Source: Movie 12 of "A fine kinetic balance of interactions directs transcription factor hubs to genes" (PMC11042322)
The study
The authors use light-sheet imaging of living early Drosophila embryos, single-molecule tracking and genomics to ask how local high-concentration accumulations of Zelda ("hubs") form and reach genes, comparing normal Zelda with mutant versions.

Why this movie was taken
It is one of a set of long recordings, one per Zelda version. Here the embryo is heterozygous for ZF1–6, in which all six zinc fingers, including those that make up the DNA-binding domain, are scrambled; wild-type Zelda is also present. Green is mNeonGreen fused to the mutant protein; the round green objects are nuclei. Single panel, 3D rendering of lattice light-sheet volumes (planes 0.3 µm apart over 18.9 µm; a volume about every 5.5 s according to the methods), covering nuclear cycles 12 to 14. The printed clock, apparently min:s, runs from 0:06 to 81:17. Scale bar 5 µm. No genotype label is visible in the frames seen; identification rests on the caption and file order.

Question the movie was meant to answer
How is this mutant Zelda distributed within nuclei, and does its distribution change over time within and between nuclear cycles 12 to 14?

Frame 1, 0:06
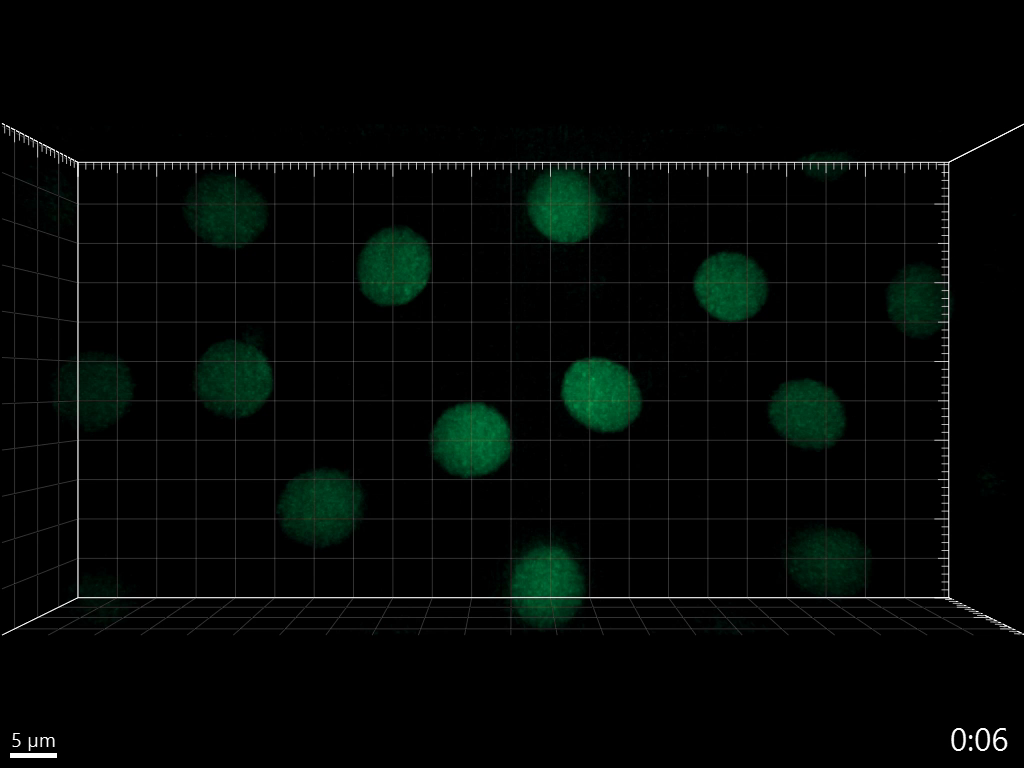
The embryo is a syncytial blastoderm: its nuclei share one cytoplasm and divide nearly in synchrony every ten to twenty minutes, with interphases lengthening toward cycle 14. Maternally supplied Zelda normally enters these nuclei after each mitosis, binds its motifs even in nucleosome-covered DNA, and helps open enhancers for zygotic genome activation. Wild-type Zelda is known from other work to gather in many short-lived hubs (PMC6307861), thought to depend on both DNA binding and its disordered regions. Here the labelled copy has all its zinc fingers scrambled, so it should not recognise those motifs. The movie therefore tests what distribution remains without them, while unlabelled wild-type Zelda probably keeps the embryo developing.

The nuclei are now in interphase, probably of cycle 10 or 11 rather than the stated 12. They are sparse, about 15 µm from their nearest neighbours and about 3 per 1,000 µm², three or more doublings below the roughly 27 counted in other embryos after the last synchronous division (PMC5374399). They are rounded, about 8 µm across and sharply bounded, with almost no signal in the cytoplasm between them, although the rendering may hide a faint pool, so the mutant protein is still imported and retained. Within each nucleus it is spread broadly, with fine grain and a few slightly brighter specks but no prominent hubs. Whether that grain is weak clustering or noise cannot be settled from one rendered frame. Dimmer nuclei toward the edges probably lie deeper on the curved embryo, rather than holding less Zelda.

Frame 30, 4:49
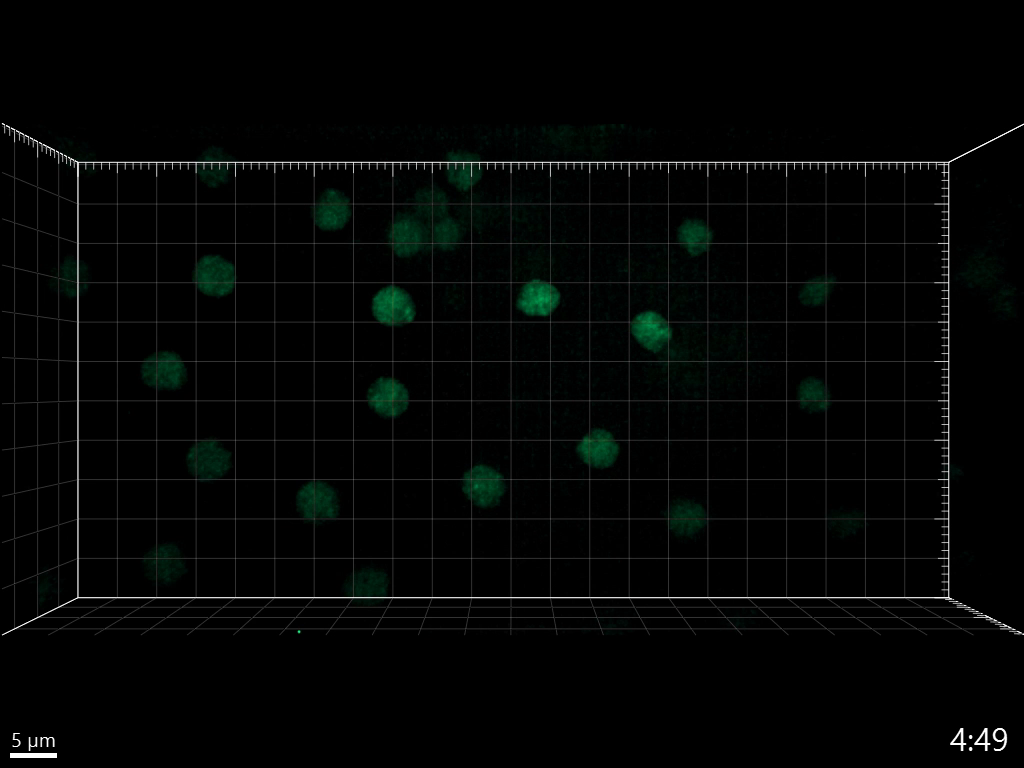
The nuclei have gone through mitosis, probably from cycle 10 to 11 given their wide spacing, and the daughters are re-importing the mutant Zelda. By 0:54 its signal had dropped while nuclear outlines persisted, suggesting leakage as the envelopes became permeable. By 1:43 it was gone, with no labelled chromosomes, so the protein probably diluted into the cytoplasm. Wild-type Zelda also leaves mitotic chromosomes (PMC6281682), so this loss alone does not reveal the mutation.

Signal began returning around 4:00, and by 4:49 it fills roughly twice as many nuclei, each only about 4–5 µm across. Import therefore does not need intact zinc fingers. Both loss and return came about ten to twenty seconds earlier on one side, where daughters now look rounder, consistent with a mitotic wave. The daughters look patchier than before. The protein may fill gaps around still-compact chromatin, or may associate with it as wild-type Zelda does in telophase (PMC6307861); these patches are not clearly hubs.

Two small bodies kept their signal throughout, and a third joined them from about 2:50, so their envelopes probably stayed closed. They may be yolk nuclei or nuclei that dropped out of the synchronous cycle; similar bodies appear in the wild-type Zelda movie, so they need not reflect the mutation. Between about 3:00 and 4:20 the pair was carried about 15 µm toward the side that divided first, and the third body moved the same way before fading. Nuclei in other embryos likewise drift toward the poles just after mitosis (PMC8641897).

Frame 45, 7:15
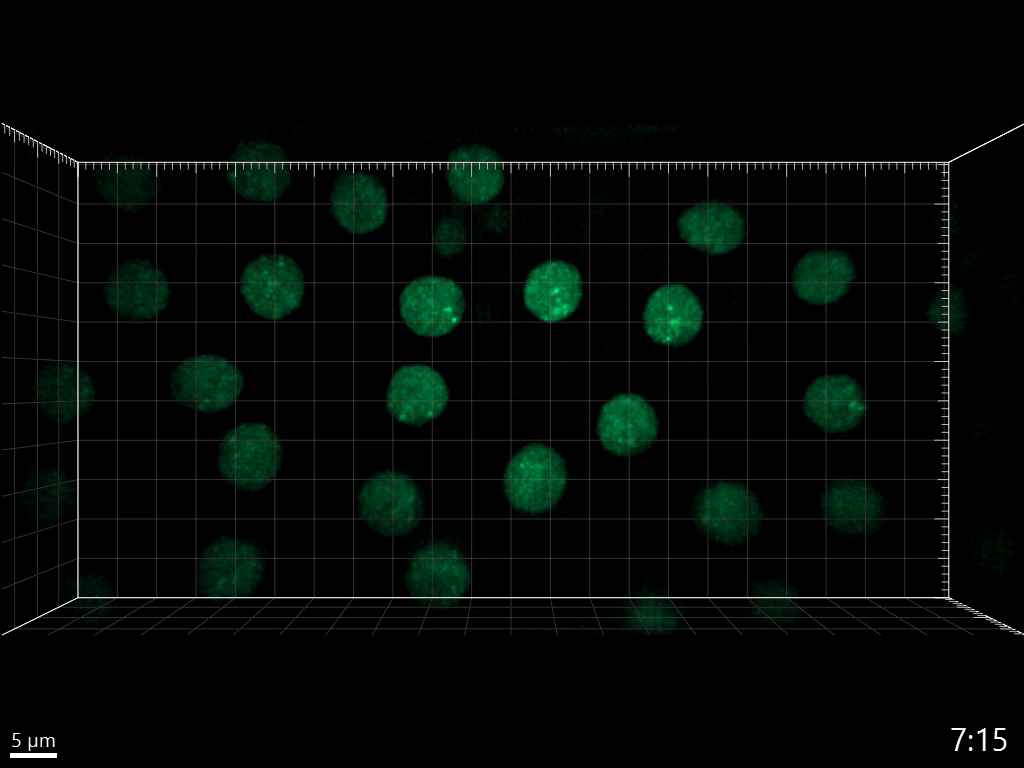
The daughter nuclei are swelling as they re-form interphase nuclei, and they keep importing mutant Zelda. Their diameter rises from about 4.5 to 6.5 µm, roughly threefold in volume. The signal nevertheless brightens, mostly before 6:00, so net import outpaces the dilution from swelling.

Within this import phase, discrete accumulations emerge. Bright foci are distinct in some nuclei by 5:18, become commoner and sharper until about 6:30, and then soften in several nuclei. In three neighbours, small groups remain at 7:15, often off to one side. One nucleus keeps such a group near its edge for about two minutes, so these are not single-frame noise. Scrambling the fingers therefore does not abolish local enrichment, though most of the protein stays diffuse. The foci may reflect disordered-region contacts, including with wild-type Zelda, or trapping in a nuclear body or compact chromatin; without a DNA marker, these cannot be distinguished.

The small out-of-step bodies fade, perhaps sinking out of the imaged volume.

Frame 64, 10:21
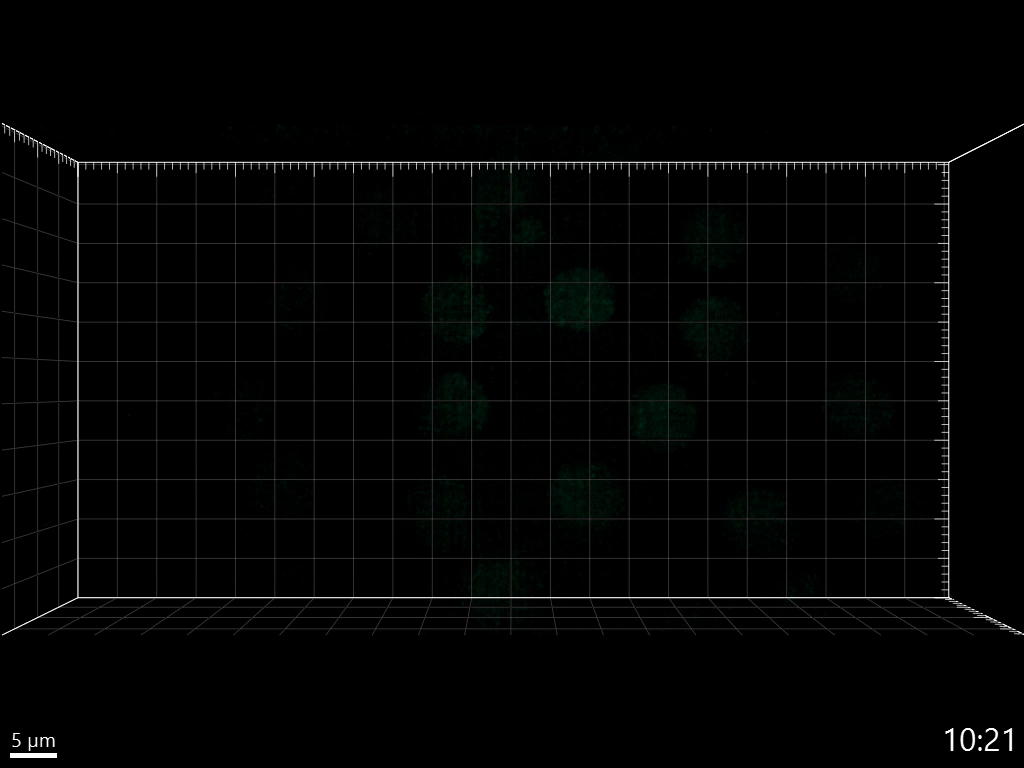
The nuclei finish a short interphase and enter another mitosis, and the mutant Zelda loses its foci well before it leaves. The foci weaken from 7:44 and are almost gone by 8:53, while nuclear outlines stay sharp. Nuclei keep swelling, from about 6.5 to 7.5 µm, so modest dilution may explain the early dimming. It would not by itself turn a focal pattern uniform, so the accumulations appear to be an early-interphase state. They may dissolve as chromatin decondenses or replicates, or as binding partners disperse.

From about 9:22 the signal drops steeply, leaving faint, full-sized nuclei by 10:21. Nuclei on one side empty first, the same side as before, which fits a mitotic wave opening the envelopes rather than bleaching. No chromosome-shaped signal is visible. The small bodies come faintly back into view as the nuclei around them empty.

The two signal losses are only about nine minutes apart. The cycles up to cycle 10 take 9–10 minutes in other embryos and then lengthen (PMC3616919), so this is too short for cycle 13 and fits cycle 11 ending.

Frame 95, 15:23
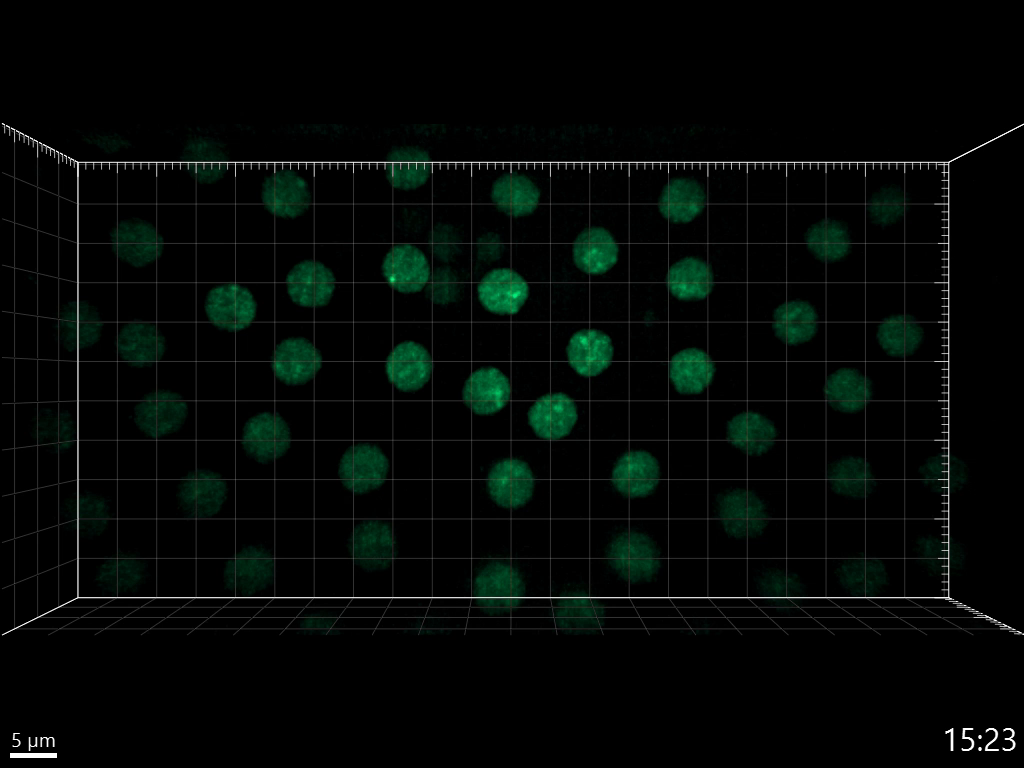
The nuclei complete another division, probably from cycle 11 into 12, and repeat the sequence of import followed by focus formation. The mutant Zelda is undetectable in them from about 11:00 to 13:00, again without labelled chromosomes. By 13:36 it is back in nearly twice as many daughters, which are small and irregular, as expected while envelopes re-form around compact chromosomes. Import is steepest before 14:34, when the nuclei are round, about 4–4.5 µm across and mostly mottled. A first sharp focus stands out at one nuclear edge by 14:54, and by 15:23 nuclei reach about 5 µm and several carry one or more distinct foci.

The foci thus sharpen about a minute and a half after import becomes visible, much as in the previous cycle. This recurrence argues for a cycle-linked assembly, perhaps on a nuclear body or compact chromatin that re-forms each time, rather than chance clustering.

The small bodies had not left the volume for good: three keep signal through mitosis and brighten by 12:47, before the daughters refill, perhaps importing protein released into the cytoplasm. They then drift about 5 µm toward the side that emptied first, a smaller version of the earlier post-mitotic movement.

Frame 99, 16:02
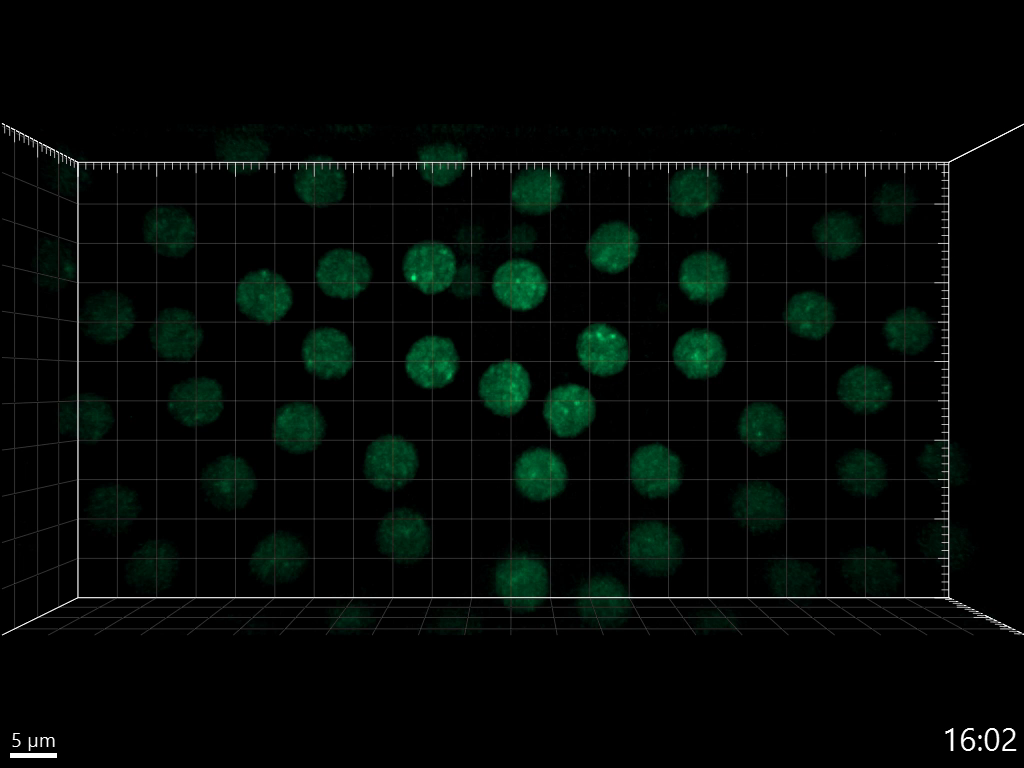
The nuclei are still expanding in early cycle 12, and the mutant Zelda rearranges within them while import continues. Diameters rise from about 5.2 to 5.7 µm, a gain in volume of about a third or more, while brightness falls by only about a tenth, so import continues but no longer quite offsets dilution.

The foci differ in stability. One nucleus keeps a pair throughout. Another has a focus at its edge that weakens and then brightens again at the same place, suggesting a lasting site with fluctuating occupancy, although changing focus or noise could contribute. In other nuclei, a focus fades within about twenty seconds or elongated patches smooth out. Some sites may therefore be anchored while others are transient contacts.

The nuclei also move together, by about 3.5 µm on the side that divided first but only about 1.5 µm on the other. They now move away from the leading side, opposite to the small bodies' drift just after mitosis. This resembles the back-and-forth collective motion described after mitosis in other embryos (PMC8641897), rather than simple stage drift.

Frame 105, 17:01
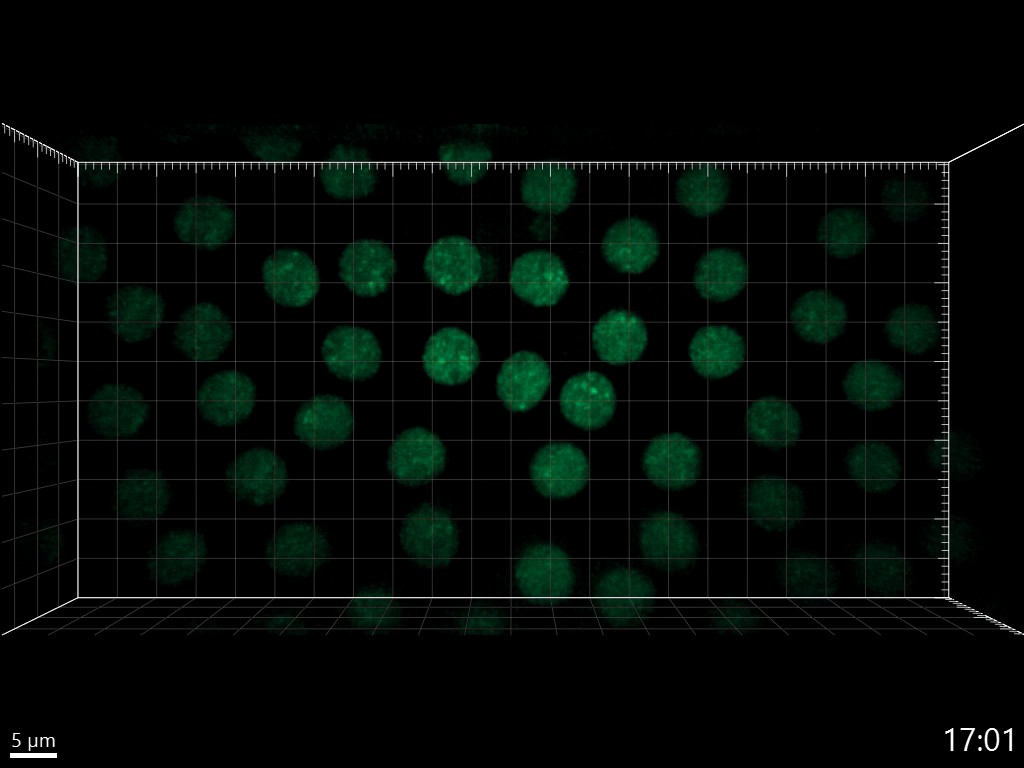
The nuclei keep swelling in early cycle 12, and the brightest accumulations of mutant Zelda begin to soften. Diameters rise from about 5.7 to 6.1 µm, roughly 20–25% in volume, while overall brightness falls by about a tenth, so import probably still nearly offsets dilution.

The softening is uneven. One nucleus holds its strong edge focus for most of the minute, dimming and partly recovering, before it largely blends into the background by 17:01. Its neighbour's edge focus likewise flickers at one site and ends faint. The pair noted earlier persists but weakens, while a third nucleus trades large foci for smaller specks. Stable positions with fluctuating brightness fit anchored sites exchanging protein, although noise contributes.

Softening starts about three minutes after import becomes visible, similar to the previous cycle. That timing suggests a link to nuclear re-formation or chromatin decondensation, but the foci could still return later in this interphase.

The graded tissue flow continues in the same direction, again about 3 µm on one side and about 1 µm on the other.

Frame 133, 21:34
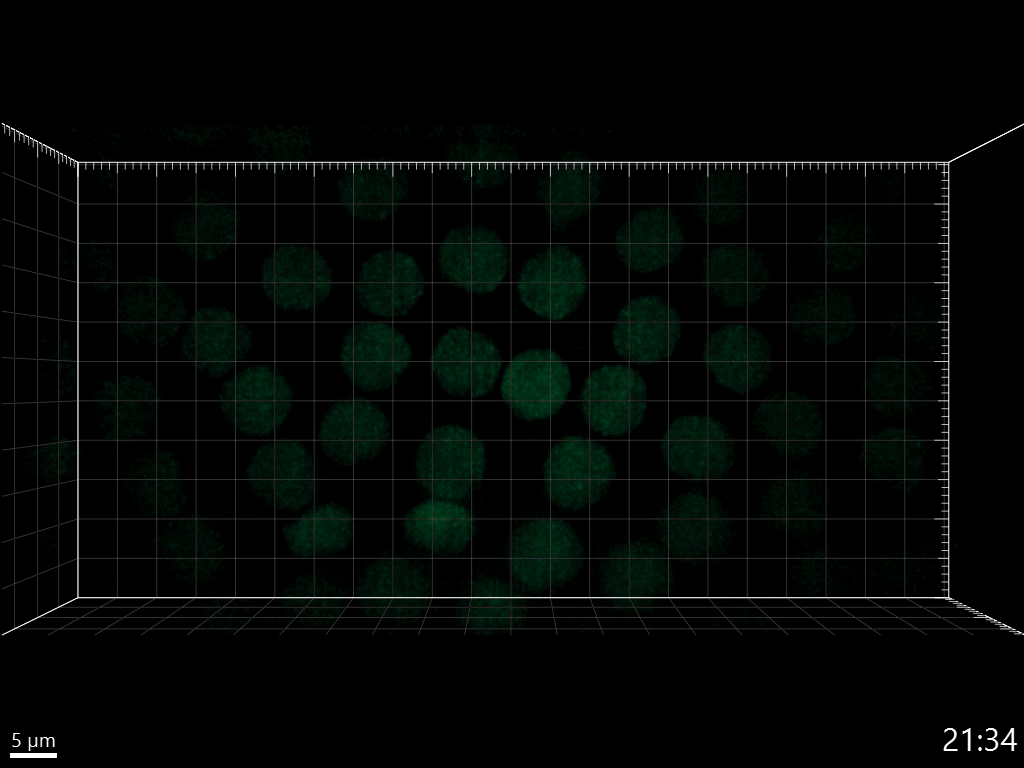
The nuclei finish another interphase, disperse their accumulations of mutant Zelda and begin losing the protein, apparently on entering mitosis. They first swell from about 6.1 to 7.3 µm, roughly 1.7-fold in volume, while dimming gradually, as expected if import no longer offsets dilution. Foci become scarcer from 17:50. One nucleus still has a small group near its edge at 19:18, a neighbour keeps faint specks at 20:06, and by 20:45 nearly all are uniform. The foci thus do not return late in interphase, which strengthens the case for an early-interphase assembly.

Between 20:45 and 21:34 the signal falls steeply without further swelling, so leakage through permeabilising envelopes is more likely than dilution. One central nucleus and two flattened ones retain more signal than their neighbours, perhaps because they lag slightly.

This loss comes about twelve minutes after the last, compared with nine for the cycle before, as expected of cycle 12 when successive cycles lengthen (PMC3616919).

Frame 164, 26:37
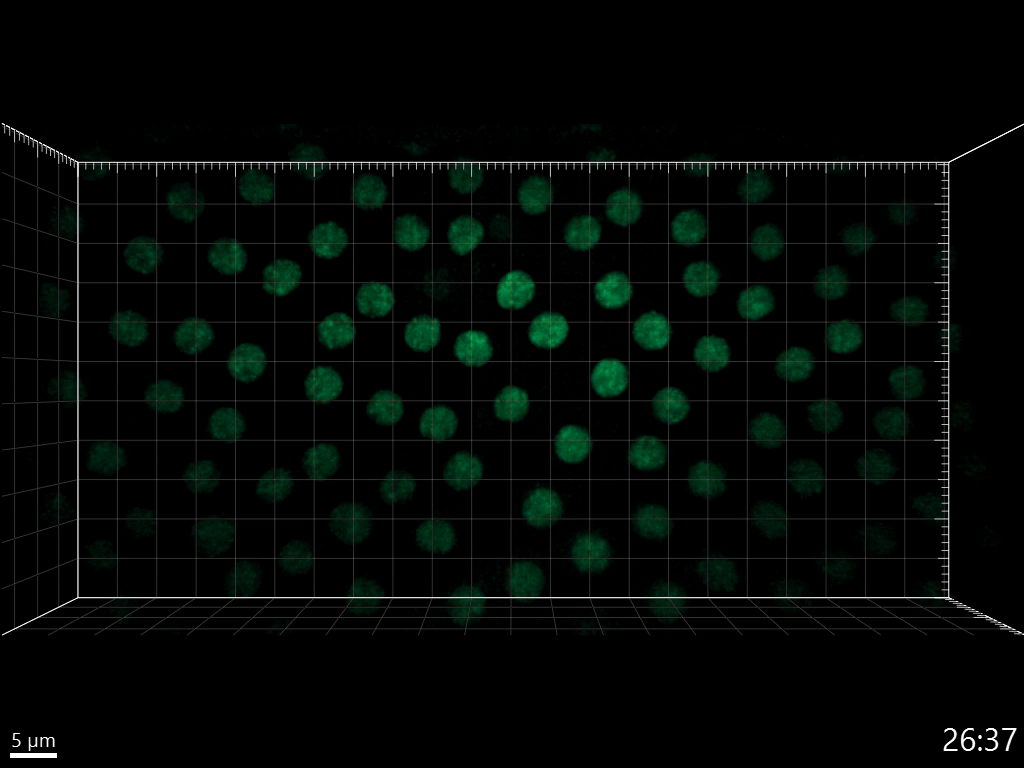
The nuclei complete a third division and begin rebuilding their pool of mutant Zelda in smaller daughters. Most are nearly empty by 22:23, while the two flattened nuclei still hold clear signal, so they probably opened their envelopes later; by 23:12 they have emptied too. No labelled chromosomes appear, again fitting release into the cytoplasm.

Import becomes visible around 25:29, almost together across the field, in roughly twice as many nuclei. They are first about 3 µm across, irregular and patchy, with dark gaps probably left by compact chromatin. By 26:37 they are round, about 4 µm across and brighter despite growing, so import outpaces dilution. They remain mottled, with brighter patches in several but few isolated foci, resembling the stage before focus formation in earlier cycles.

The small bodies nearly vanish this time, then faintly refill just before the daughters, so their envelopes may not stay fully closed.

The preceding cycle of about twelve minutes and the further doubling of nuclear density both favour entry into cycle 13.

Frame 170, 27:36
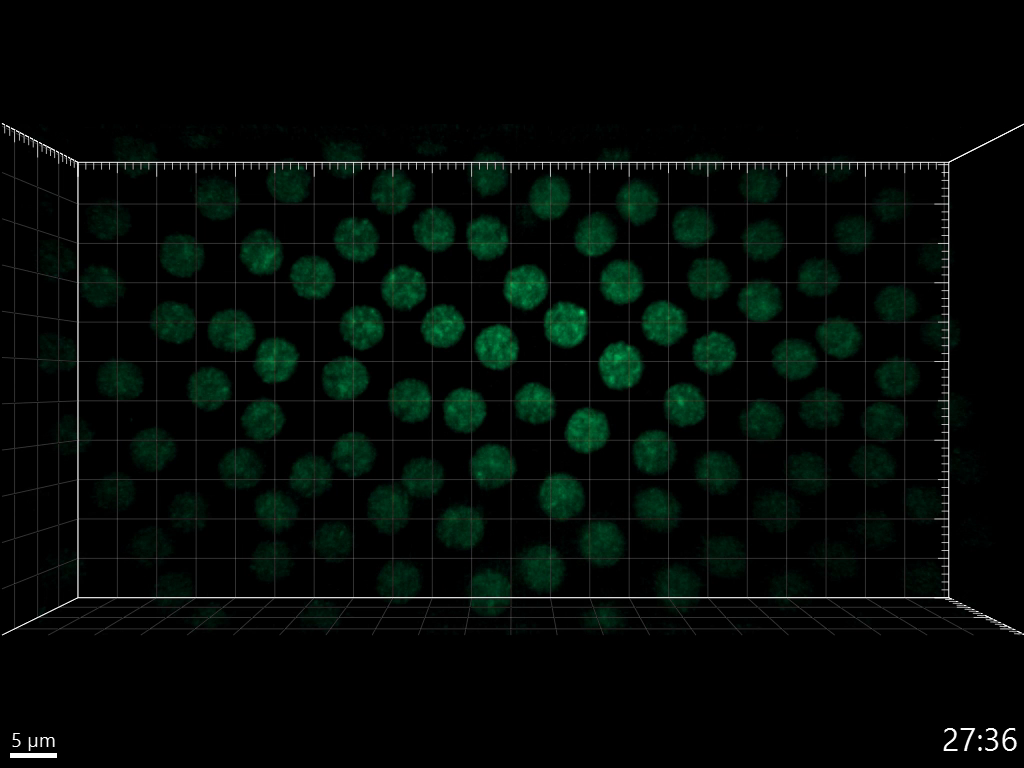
The daughter nuclei keep expanding and importing mutant Zelda, and its coarse mottling begins to resolve into small foci. Their diameter grows from about 4.0 to 4.6 µm, roughly 1.5-fold in volume, while brightness holds, so import still keeps pace with dilution. From about 27:06 several nuclei show fine specks, and by 27:36 one central nucleus has a sharp focus at its edge. That focus stands out clearly only at the end, so its persistence is untested.

The specks appear about one and a half to two minutes after import became visible, close to the delay in earlier cycles. This again favours assembly linked to nuclear re-formation, although most of the protein remains diffuse and the foci are so far finer than before.

The nuclei also flow unevenly again: one side advances about 3 µm toward the centre while the opposite edge shifts about 1 µm the other way. This converging pattern suggests post-mitotic cortical or cytoplasmic flow.

